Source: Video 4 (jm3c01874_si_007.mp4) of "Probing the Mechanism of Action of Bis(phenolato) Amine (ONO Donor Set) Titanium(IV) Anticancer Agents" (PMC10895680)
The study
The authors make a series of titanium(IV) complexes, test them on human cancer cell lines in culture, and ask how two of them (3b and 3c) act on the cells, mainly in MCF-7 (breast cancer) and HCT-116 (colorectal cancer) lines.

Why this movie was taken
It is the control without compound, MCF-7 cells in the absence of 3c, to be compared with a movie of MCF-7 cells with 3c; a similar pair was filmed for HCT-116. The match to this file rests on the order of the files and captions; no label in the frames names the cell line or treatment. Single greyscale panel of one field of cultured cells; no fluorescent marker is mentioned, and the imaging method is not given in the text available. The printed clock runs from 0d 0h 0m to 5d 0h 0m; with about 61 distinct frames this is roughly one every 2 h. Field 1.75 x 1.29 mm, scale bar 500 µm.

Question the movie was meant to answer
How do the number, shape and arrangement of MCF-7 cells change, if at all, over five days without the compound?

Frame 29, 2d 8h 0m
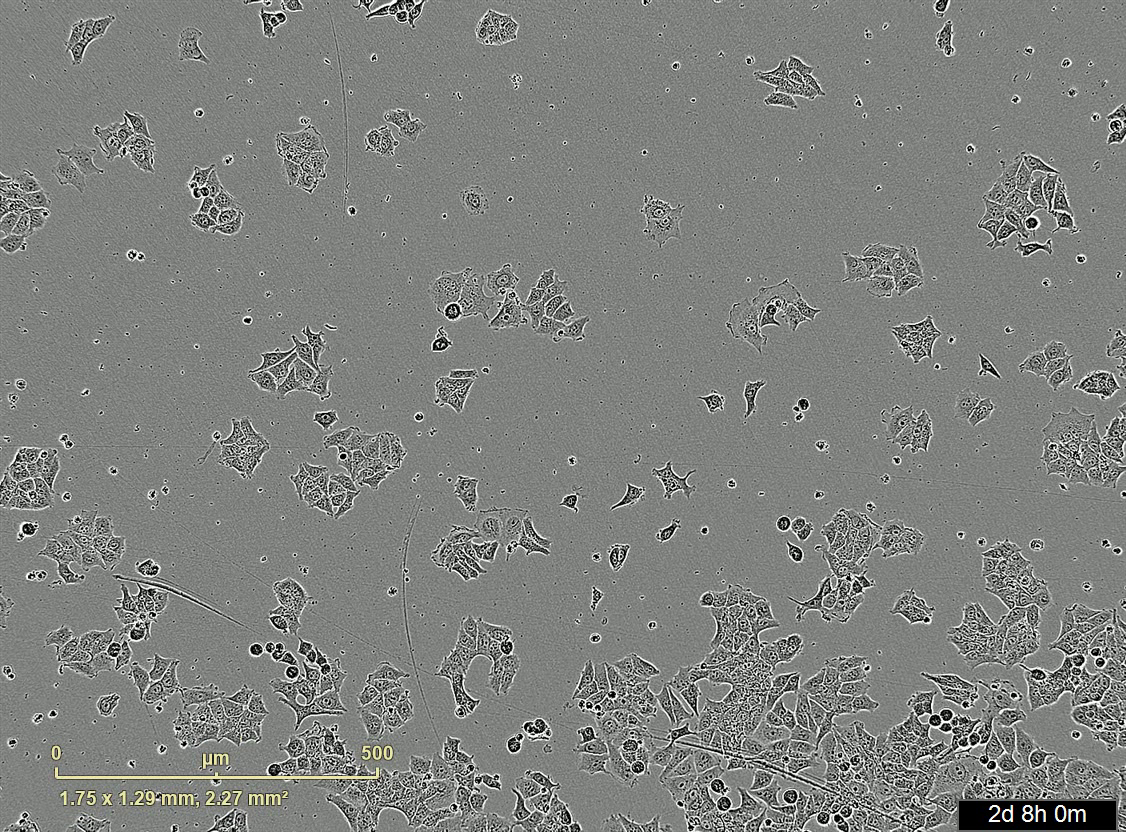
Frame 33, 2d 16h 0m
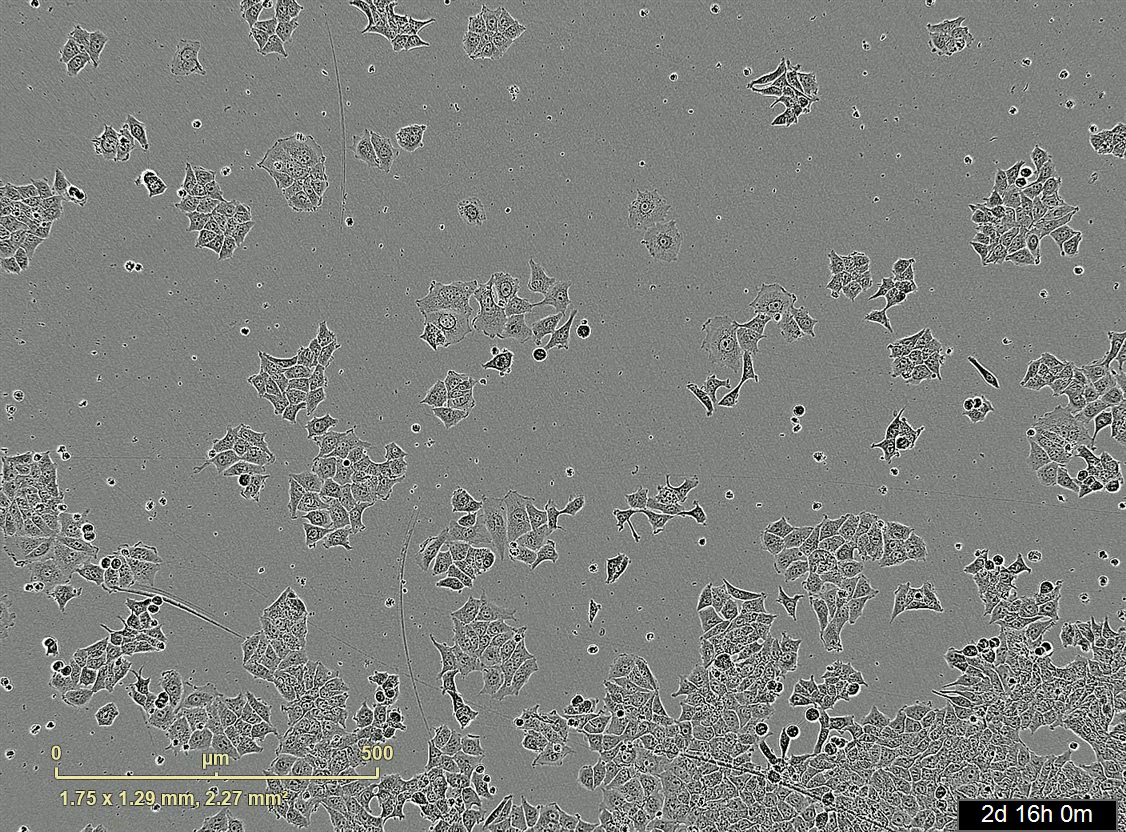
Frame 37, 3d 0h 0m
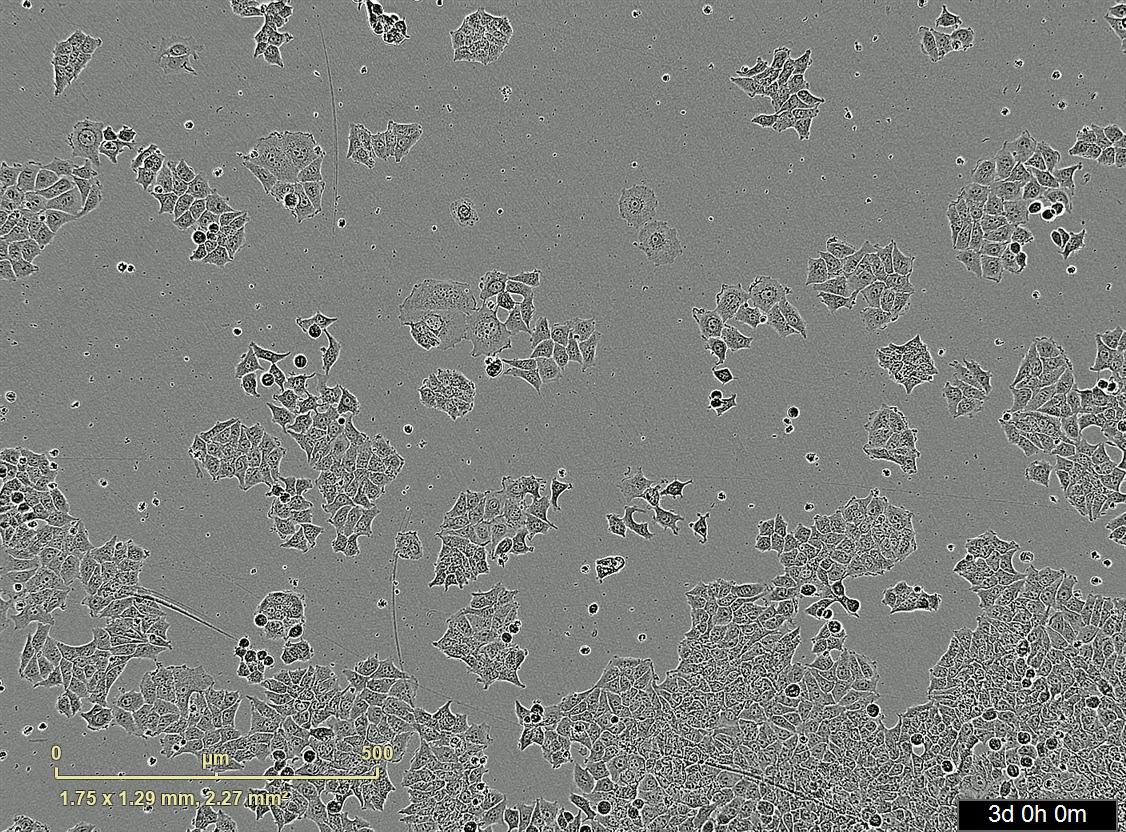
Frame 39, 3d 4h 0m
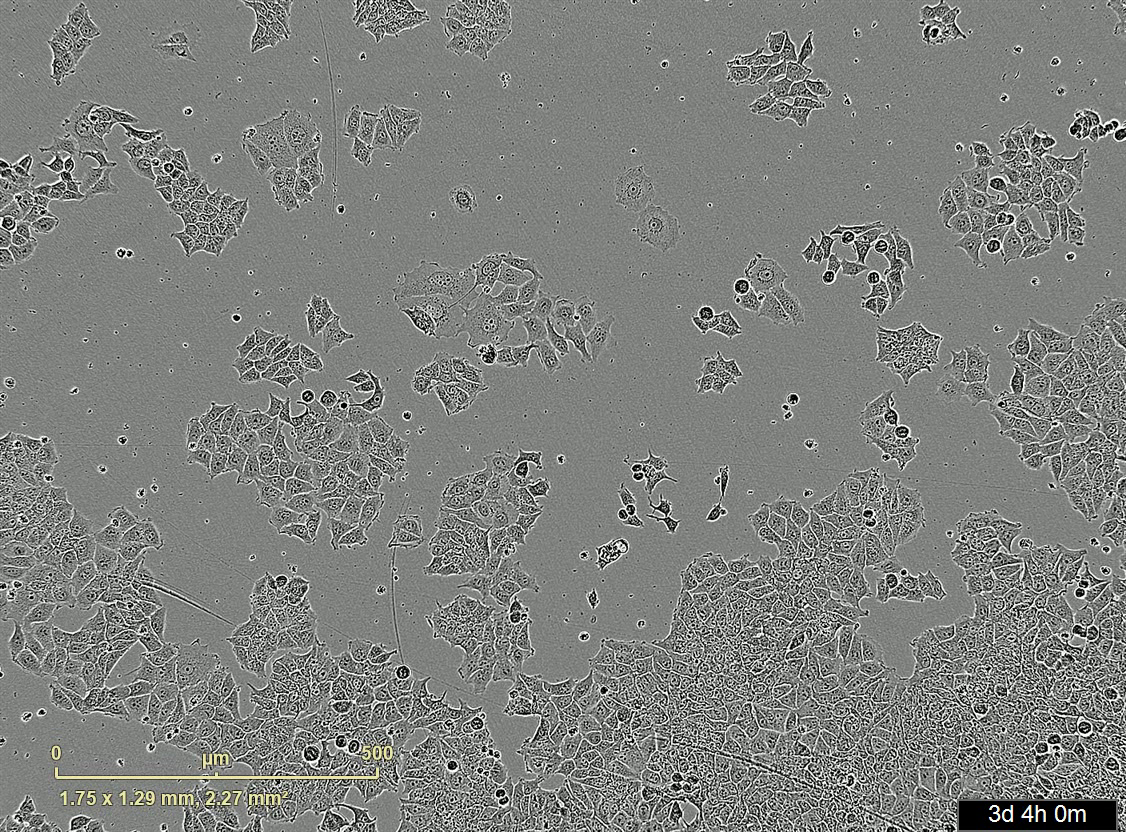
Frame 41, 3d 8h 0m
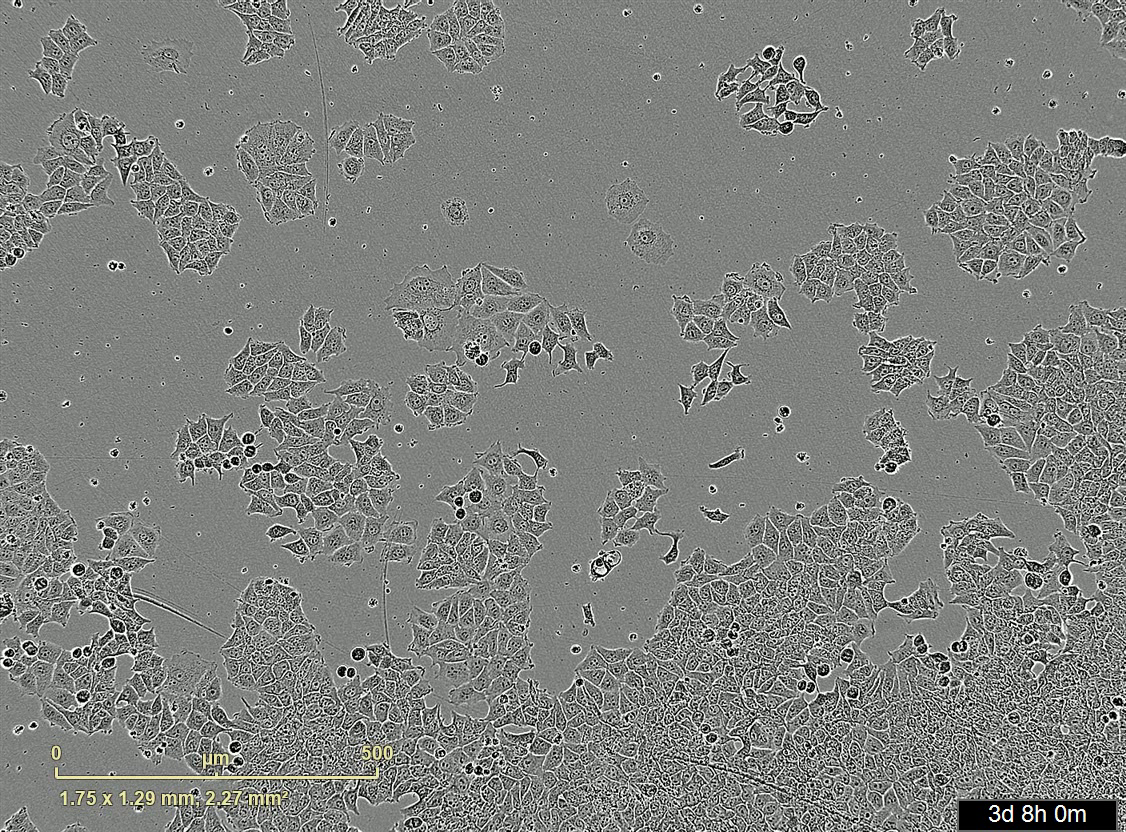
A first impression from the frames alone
Two adjacent cell groups round up about every 16 h, roughly 8 h out of phase. Frames show: groups of round cells in the lower-left sheet at 2d 16h, 3d 8h, 4d 0h and 4d 16h, with flatter intervals between. The adjacent dome lobe or its precursor island shows groups at 2d 8h, 3d 0h and 3d 16h, and more at its crest around 4d 10h. Known: in HCT-116, sister cycle times correlate and the mean cycle is near 16 h (PMC6299096). Inference: these are domains descended from different founders, each keeping its own division phase over three or four cycles. It is surprising that the phase does not blur sooner. This would explain the bursts better than a field-wide cue, because neighbours in the same medium would be out of phase. Local coupling that preserves phase is a further possibility. The notes describe bursts but not this recurrence. Frames were sampled unevenly, so the period is provisional.

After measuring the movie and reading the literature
Neighbouring cell groups divide on separate clocks
In one film of untreated cancer cells, most countable patches divide in bursts about every 16 hours, each with its own timing, most simply because the cells in a patch descend from a few founders and keep similar division times.

What could not be tested comes first. There is one independent field only, no lineage labels, and 2 h between frames; the treated films have too few divisions to compare. Moreover this 'MCF-7 control' is pixel-identical in all frames to the 'HCT-116 control', so the cell line is unknown.

Within this film the recurrence is real. Round cells in the lower-left sheet peak at frames 33, 41, 49 and 57, and in the dome at 22, 29, 37 and 45, roughly 8 h out of step. The discs are dividing cells: plates and daughter pairs are visible, and cells respread a frame later. The dome beat claimed near 4d 10h is not clean.

It is not special to these two groups. Of 20 colonies with enough events in frames 19-43, 15 cluster in phase and recur at 16 h; in frames 36-60, 23 of 35 do. Five and twelve do not, and the largest merged colony was left out. Over the field, round cells within 62 um recur together at 16 and 32 h and avoid 8, 24 and 40 h; shuffling frames removes this. The field as a whole has no clear beat (p = 0.09), so a shared cue is not the cause.

Descent is the best explanation, seen in one lineage and inferred for the rest. The dome body goes back to one cell, whose four descendants divide within about one frame. Early on, pairs 40-80 px apart in one colony keep the rhythm while equally distant pairs in different colonies do not, and coherence widens as patches grow. The lower-left sheet, however, has several founders.

Several results leave room for coupling. Closest different-colony pairs show some rhythm early, and more distant ones do later. Neighbouring colonies show no shared phase, but with only 7 and 12 pairs. An apparent steady offset at the dome crest rests on three detected cells, so I dropped it.

The reader found the lasting phase surprising. Published HCT-116 values in an uncoupled model leave visible phase order after four or five generations, provided the spread is near 2 h.

The source paper treats growth in bulk. Stepwise growth of single-founder stromal colonies is published. A map of touching families in separate phases is what I did not find. I score it a well-measured new case of a known kind. Labelled nuclei at 10-minute intervals would test whether contact shifts phase.

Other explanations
1. Local coupling by contact or secreted signals adding to lineage: about 15-18%. For: the different-colony rhythm just named; near-pair amplitude stays 0.55, 0.53, 0.51 (not diagnostic, since near neighbours in a bigger clone are closer relatives). Against: nearby colonies do not share phase: mean cosine 0.04 +/- 0.29 (7 pairs early), 0.17 +/- 0.27 (12 pairs late), far pairs 0.10 and -0.01. Too few pairs to exclude moderate coupling.
2. Field-wide cue: about 1% as the cause. Against: antiphase patches, no clear whole-field beat. A small bias remains: phases of the 16 significant early colonies have vector 0.39, 24 late ones 0.20.
3. Detector, focus or drift artefact: about 1%. Shuffling removes it; division figures are visible.
4. Stress or death rounding: about 1%. Discs show plates and daughter pairs and respread next frame.
5. Circadian gating: not testable here.

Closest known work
NEAREST: PMC13473582 (opened): single-founder bone-marrow stromal colonies grow in steps with mitotic avalanches, stronger in early generations, attributed to correlated division times. Same phenomenon in separate colonies; it does not, in what I read, map abutting colonies out of phase in a merging sheet, which is what is left as new.
PMC6299096 (opened): HCT-116 lineages, cycle about 16 h, SD about 2 h, sister correlation 0.73, cousin 0.34, mother-daughter about 0. Same mechanism, no phase map seen.
PMC7018508 (opened): neuroblastoma lineages, correlations out to second cousins; no patches.
PMC13624361 (opened): MDA-MB-468 lineages, exploratory synchronisation.
PMC10313040 and PMC12271079 (not opened; abstract openings only): loss of synchrony; model of lineage correlations.

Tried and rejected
Crest clone keeping a 4 h offset after contact: withdrawn as evidence; the detector finds only 2 crest cells at frame 31 and 1 at frame 39, and discs at its border also at 29 and 37. Fourth dome beat near 4d 8-10h: not clean. Whole-field rhythm: p = 0.09. si_005 as replicate: same pixels. Stage jitter to name the cell line: matches both. Treated movies: too few events. Right lobe: weaker (0.36, p = 0.013; 0.0496 for 12-22 h). Phase pull between neighbour colonies: none seen, underpowered.

